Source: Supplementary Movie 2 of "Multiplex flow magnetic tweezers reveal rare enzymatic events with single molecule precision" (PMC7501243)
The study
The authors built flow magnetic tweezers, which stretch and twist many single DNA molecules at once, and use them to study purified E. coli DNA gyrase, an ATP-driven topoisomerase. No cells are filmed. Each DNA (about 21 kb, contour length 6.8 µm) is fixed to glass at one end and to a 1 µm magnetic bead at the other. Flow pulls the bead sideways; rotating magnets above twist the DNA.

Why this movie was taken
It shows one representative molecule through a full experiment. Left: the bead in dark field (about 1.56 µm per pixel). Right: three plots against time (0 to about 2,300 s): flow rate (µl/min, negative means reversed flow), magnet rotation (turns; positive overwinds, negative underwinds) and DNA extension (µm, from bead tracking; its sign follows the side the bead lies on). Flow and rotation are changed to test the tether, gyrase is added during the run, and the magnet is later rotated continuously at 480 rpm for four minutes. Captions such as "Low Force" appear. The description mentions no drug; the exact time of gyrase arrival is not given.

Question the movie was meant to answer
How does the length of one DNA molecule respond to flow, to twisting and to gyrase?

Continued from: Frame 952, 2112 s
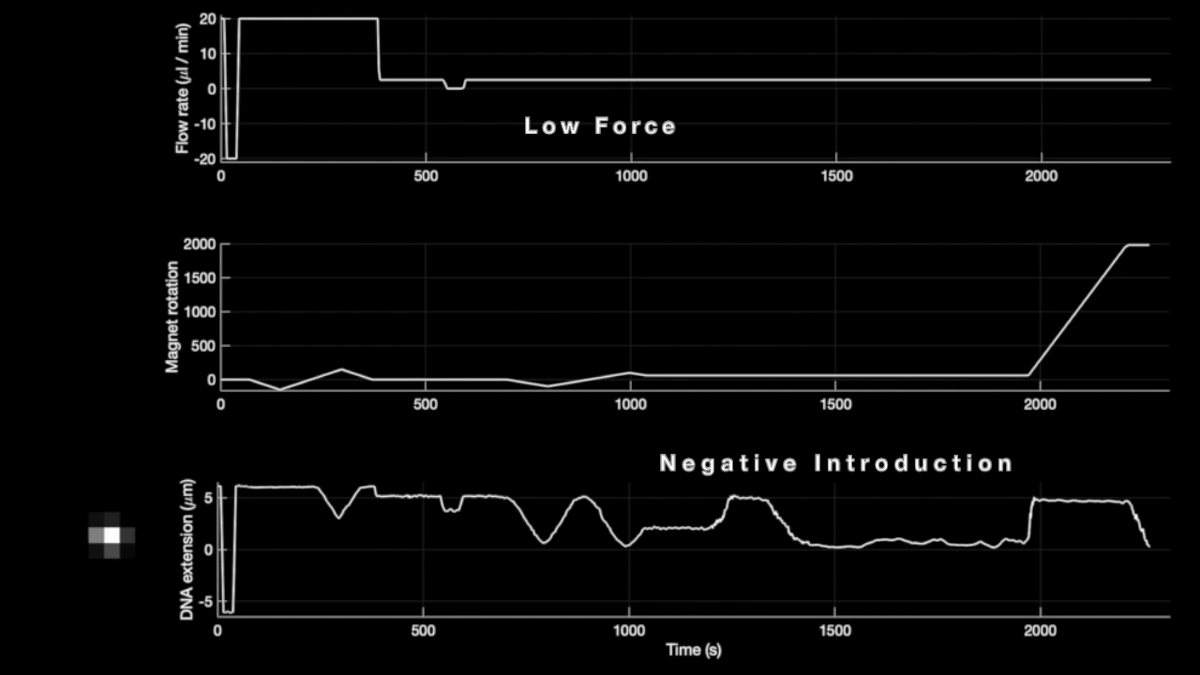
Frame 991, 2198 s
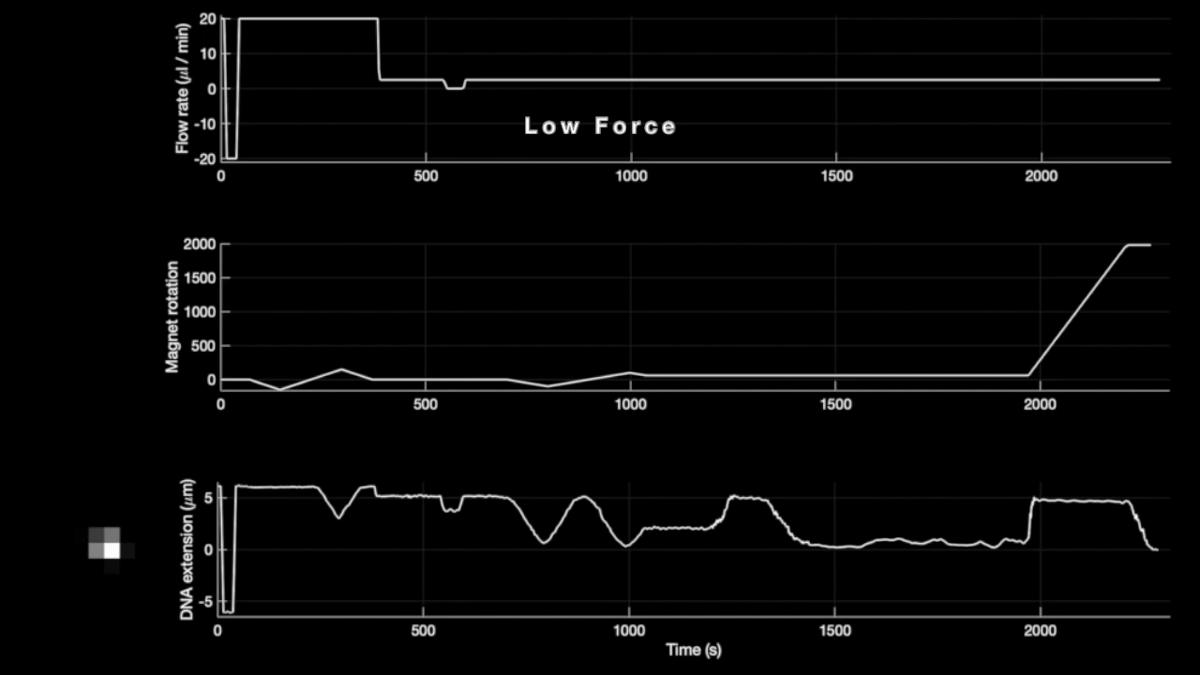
Gyrase has brought the DNA back to its compact, negatively supercoiled state, and the molecule now has almost no extended helix left to shorten. It goes only from about 0.4 to 0 µm by roughly 2,285 s on the plot clock and then levels off, while the bead moves less than a pixel closer to its anchor. Flow is unchanged, and the magnets are parked as far as their trace runs, to about 2,270 s.

This end point is slightly below the roughly 0.3 µm plateau of the first round, a gap small enough for tracking error or zero drift. The slowing therefore probably reflects the bead reaching its anchor; a torque stall or hidden cycling cannot be excluded.

If the molecule is again near −100 turns, gyrase has removed about 2,080 links since it arrived, or over 1,000 strand-passage cycles, probably shared among several enzymes. Repeating the introduction after the challenge shows that both DNA and enzymes stayed functional.

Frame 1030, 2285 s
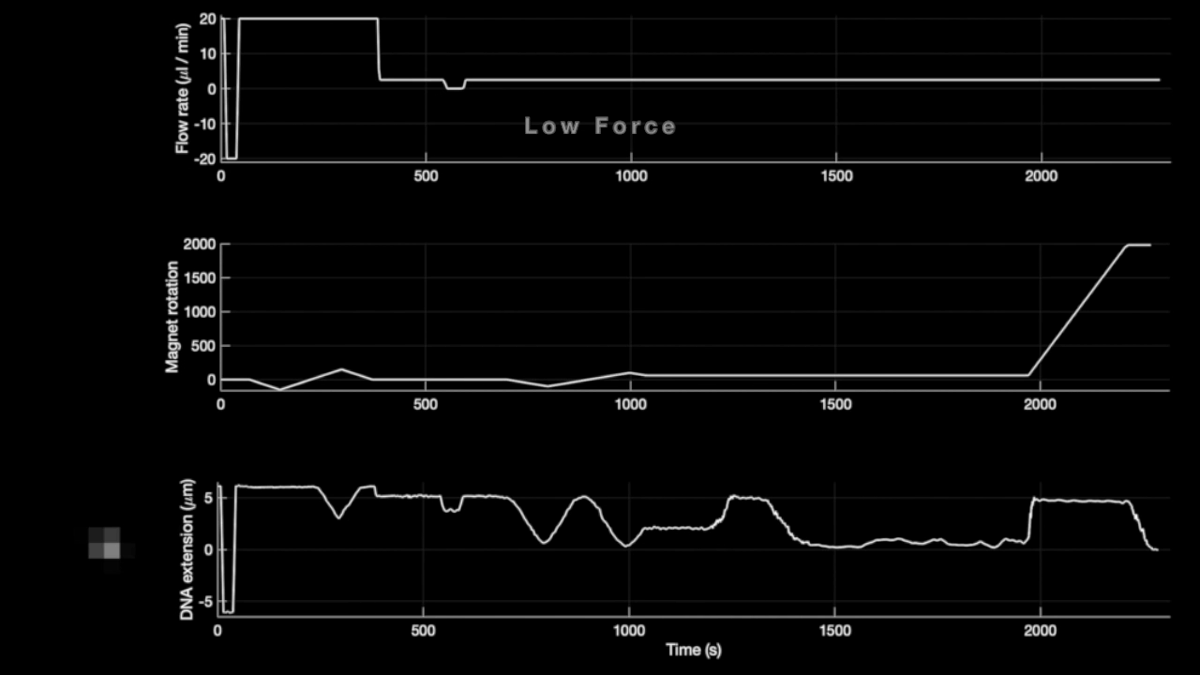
The DNA shows no further change: the record ends with the molecule compact and negatively supercoiled, at about 0 µm near 2,285 s on the plot clock, and no trace advances. The bead's light dims without changing position, along with the caption, so this is the movie fading out rather than the tether breaking; a freed bead would be swept off by the flow.

The run therefore ends with one intact duplex that gyrase has relaxed, negatively supercoiled, defended against about 1,920 added positive turns, and supercoiled again. The second introduction remains the strongest evidence that the long, extended challenge phase was active turnover rather than a nick.

Two questions stay open. Length near zero cannot show whether gyrase has stalled or is still cycling, and one trace gives only total rates, so the number of enzymes sharing the work, probably several, is inferred rather than counted.

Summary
One intact DNA duplex reports its linking number through its length: unconstrained turns coil it into plectonemes that pull the bead toward its anchor. On the plot clock, reversed flow swings it from about +6.1 to −6.1 µm and back (to 45 s). At high force it shortens only when overwound (75–375 s), probably because underwound strands separate; at low force it coils both ways (700–1,000 s), losing about 60 nm per turn. Parked at +60 turns, it holds 2.1 µm until about 1,195 s, when gyrase probably arrives. Gyrase removes the positive supercoils by 1,250 s, then adds negative ones, shortening the DNA to about 0.35 µm by 1,478 s. Between about 1,970 and 2,210 s the magnets add some 1,920 turns. The DNA first re-extends, then stays near 4.55–4.9 µm as gyrase removes turns as fast as they arrive. When rotation stops, gyrase coils it to about 0 µm by 2,285 s, after roughly 1,000 strand-passage cycles in total.

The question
The movie answers it clearly for this molecule. Flow sets tension and direction, so length mirrors on reversal and falls from 6.1 to 5.2 µm at low flow (frames 120 and 533 s). Twist shortens DNA reversibly, with handedness mattering strongly only at high force (406, 786 and 1073 s). Gyrase first lengthens positively coiled DNA, then shortens it without magnet rotation (1206–1625 s), and holds length against continuous winding (1959–2019 s). Renewed coiling afterward (2112 s) excludes a nick. The answer is partial for mechanism: gyrase's arrival is inferred, enzymes cannot be counted, there is no ATP-free control, and near-zero length hides further supercoiling.

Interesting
1. Gyrase's second round of negative supercoiling runs at about 1.6 links per second against 0.9 in the first, and lacks the roughly 80 s lag. More enzymes may have loaded, but one E. coli gyrase is credited with 1–2 supercoils per second (PMC7038939), so fewer pauses by a single enzyme would also fit; the rate difference is firm, the cause open, from one molecule. Vary gyrase concentration, or wash out free enzyme before a second round.

2. Gyrase's output rises from about one cycle per second in relaxation to four under continuous winding, with length nearly constant until a small dip in the last half minute. Surplus positive crossings may speed it, a feedback useful ahead of polymerases. The match is firm; the feedback is a guess, since enzyme loading could contribute. Step the winding speed up and down until the DNA collapses, with labelled gyrase counted.

3. Gyrase-treated DNA wanders between 0.3 and 1 µm (1,565–1,970 s), yet re-extends after only about 100 added turns. Supercoiling may be poised near −5%, below the −9 to −12% reached on plasmids (PMC7038939), with gains and losses balanced. The limit is fairly likely. The bead visibly moves with the wandering trace, so tracking noise is an unlikely cause, but surface sticking or stage drift could still mimic it. Remove ATP, and compare with enzyme-free DNA at −100 turns and with neighbouring stuck beads.

